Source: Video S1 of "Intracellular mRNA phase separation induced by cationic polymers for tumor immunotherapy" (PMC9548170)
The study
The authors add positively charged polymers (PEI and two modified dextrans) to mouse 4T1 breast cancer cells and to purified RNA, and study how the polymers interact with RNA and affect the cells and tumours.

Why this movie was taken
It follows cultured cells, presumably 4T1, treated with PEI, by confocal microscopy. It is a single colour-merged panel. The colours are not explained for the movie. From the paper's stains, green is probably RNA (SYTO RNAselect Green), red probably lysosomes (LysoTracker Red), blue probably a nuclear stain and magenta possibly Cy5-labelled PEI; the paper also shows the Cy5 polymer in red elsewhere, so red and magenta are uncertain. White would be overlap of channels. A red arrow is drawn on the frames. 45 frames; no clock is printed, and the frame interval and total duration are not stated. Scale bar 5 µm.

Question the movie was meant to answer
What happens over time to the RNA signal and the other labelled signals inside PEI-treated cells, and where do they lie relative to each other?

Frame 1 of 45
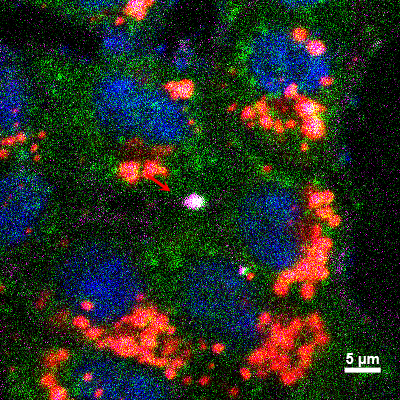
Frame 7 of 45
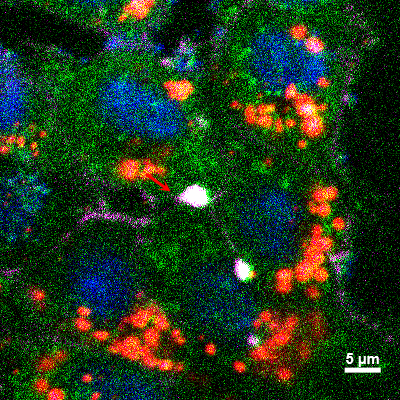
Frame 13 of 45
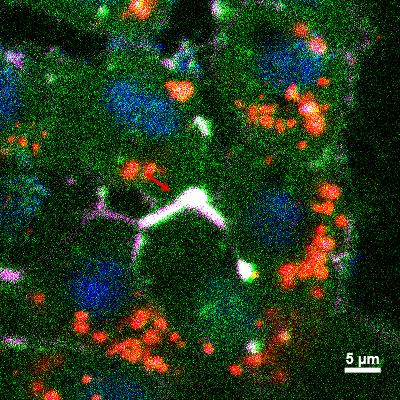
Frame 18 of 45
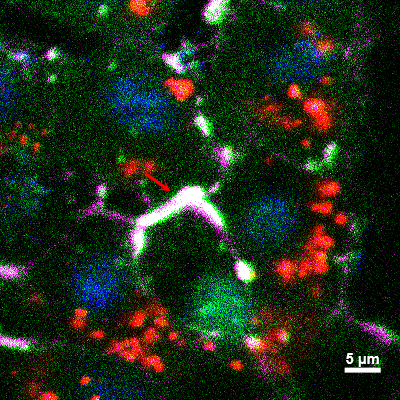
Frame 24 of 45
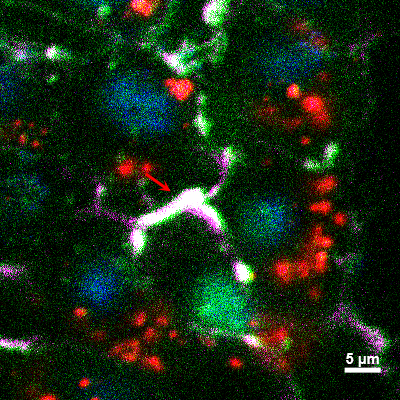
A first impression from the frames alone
A compact polymer-RNA body turns into a film along the borders after a lag, like a droplet starting to wet a surface. Seen: the body stays compact through frame 8. At frame 9 a thin polymer line links it to the strand on its left, and by frame 11 two thick arms follow the curved border. The arms then keep nearly the same outline to frame 45. Inference: a sharp change from compact to spread, followed by arrest, could mean a fluid complex that wets the membrane and then gels. It could equally mean that a closed cleft opened and let polymer in, or that new complex assembled in place. Saturation prevents a check on whether the body lost material.

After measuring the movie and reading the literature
Polymer-RNA film appears along cell borders
A compact polymer-RNA blob between cells gains film-like arms along the borders; one of four arms first shows as polymer without detectable RNA and the adjoining cell loses RNA staining then, so build-up in place fits somewhat better than a spreading droplet, but neither is proved.

What could not be tested comes first. No permeability dye, inert dextran or FRAP of the arms exists here, and all colours are clipped, so the cause and the mass balance stay open.

The arrowed body at a border between 4T1 cells grows but stays compact through frame 8; then two arms appear whose outline hardly changes to the end. That sequence is real. It concerns one body. In the two other movies the arrowed bodies fade without growing arms.

The left arm does not begin as body material. At frame 9 it is a polymer line, brightest mid-segment, with green close to background. At equal polymer level it carries 12 grey levels of RNA signal, against 87-98 on the matching rim of the body, and reaches 86 a frame later. However, this is one of four segments. The right, lower-left and upper-right ones carry 91-106 when first measurable. The right arm also lengthens away from the body, and the body's top edge drops about 0.3 µm. Spreading may therefore contribute there.

Elsewhere in the field, 9 of 13 new polymer patches arise apart from the two arm clusters and from the growth of the two bodies, all with RNA at onset. So bright deposits can form without spreading from the arrowed body, though some may come from other small bodies.

The cell inside the arc changes at the same time. Its RNA texture halves between frames 8 and 11 and its cytosolic green falls by a third by frame 13; the 11 largest texture losses among 135 patches lie in it. It is not alone: the right-hand cell loses 19-25% of its green, with no film in the border region measured until later.

In the other movies I counted one such cell each. Video S3's rim rises as its cell empties, but it is RNA-rich with little polymer signal, and a second cell there loses RNA without brightening in the box measured. In Video S2 a border bar appears in one frame, yet the cell had begun losing RNA earlier and shows no texture step.

My reading, at about even odds, is build-up in place at the border, perhaps fed by a leaky cell. It agrees with the paper's PI uptake and direct entry, its immobile in-cell droplets and acute necrosis under cationic carriers. Wetting, as coacervates do on liposomes, remains a live rival at about one in four. The first reader's three options therefore narrow but do not close.

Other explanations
(1) Wetting/spreading of the ready-made droplet, about 25%. For: the right arm grows outward with RNA at body-like proportion; the body's top edge falls 0.3 µm and its upper half shrinks. Against: left arm RNA-poor at f9; footprint grows 2.6-fold while the body stays saturated at the same height; the paper's in-cell FRAP shows little recovery. z-thinning cannot be excluded, and both routes may act, one per arm.
(2) A cleft opens and admits polymer, about 15% as sole cause. Explains the polymer-only line; not the RNA that follows. Untested (needs inert dextran).
(3) Focus change, about 5%. Against: lysosomes and small body stay within 1-2.4 px over f8-11. Display steps at f5 and f14 limit brightness comparison.
(4) Channel sensitivity or threshold making the left arm look polymer-only, about 5%. Matched rim argues against, but it is one frame, one segment.

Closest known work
PMC9548170 (source, opened in passages): same cells and polymers; polymer-RNA droplets, direct entry, PI uptake. Left as new: film segments along borders and their timing.
PMC4650577 (opened in passages; nearest for the mechanism): PEI and other cationic carriers cause acute necrosis with ruptured membranes, earliest after 5 min. No polymer-RNA film.
PMC9354246 (opened in passages; nearest for wetting): coacervates, one with yeast RNA, wet liposomes to different degrees. Not cells.
PMC10385077 (opened in passages): the most charged cationic glucan binds fibroblast membranes at 24 h; no RNA, no time course.
PMC8315427: seen in search a check only.

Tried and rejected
Polymer-before-RNA as a general rule: rejected, 1 of 4 segments and none of 13 patch means. Mass balance of body and arms: not possible, all colours clipped. Left-arm front speed: none measurable, fills in one to two frames. Global focus jump at f8-9: not supported. Channel offset as cause of the polymer-only line: not supported. Order in S2: bar rises in all channels in one frame. Right-hand cell and border hook in the main movie: texture falls from f9 but the hook brightens only about f15-18, with a display step and about 5 px local shift, so it is not counted as support. The S2 texture step I expected at f4 is absent.

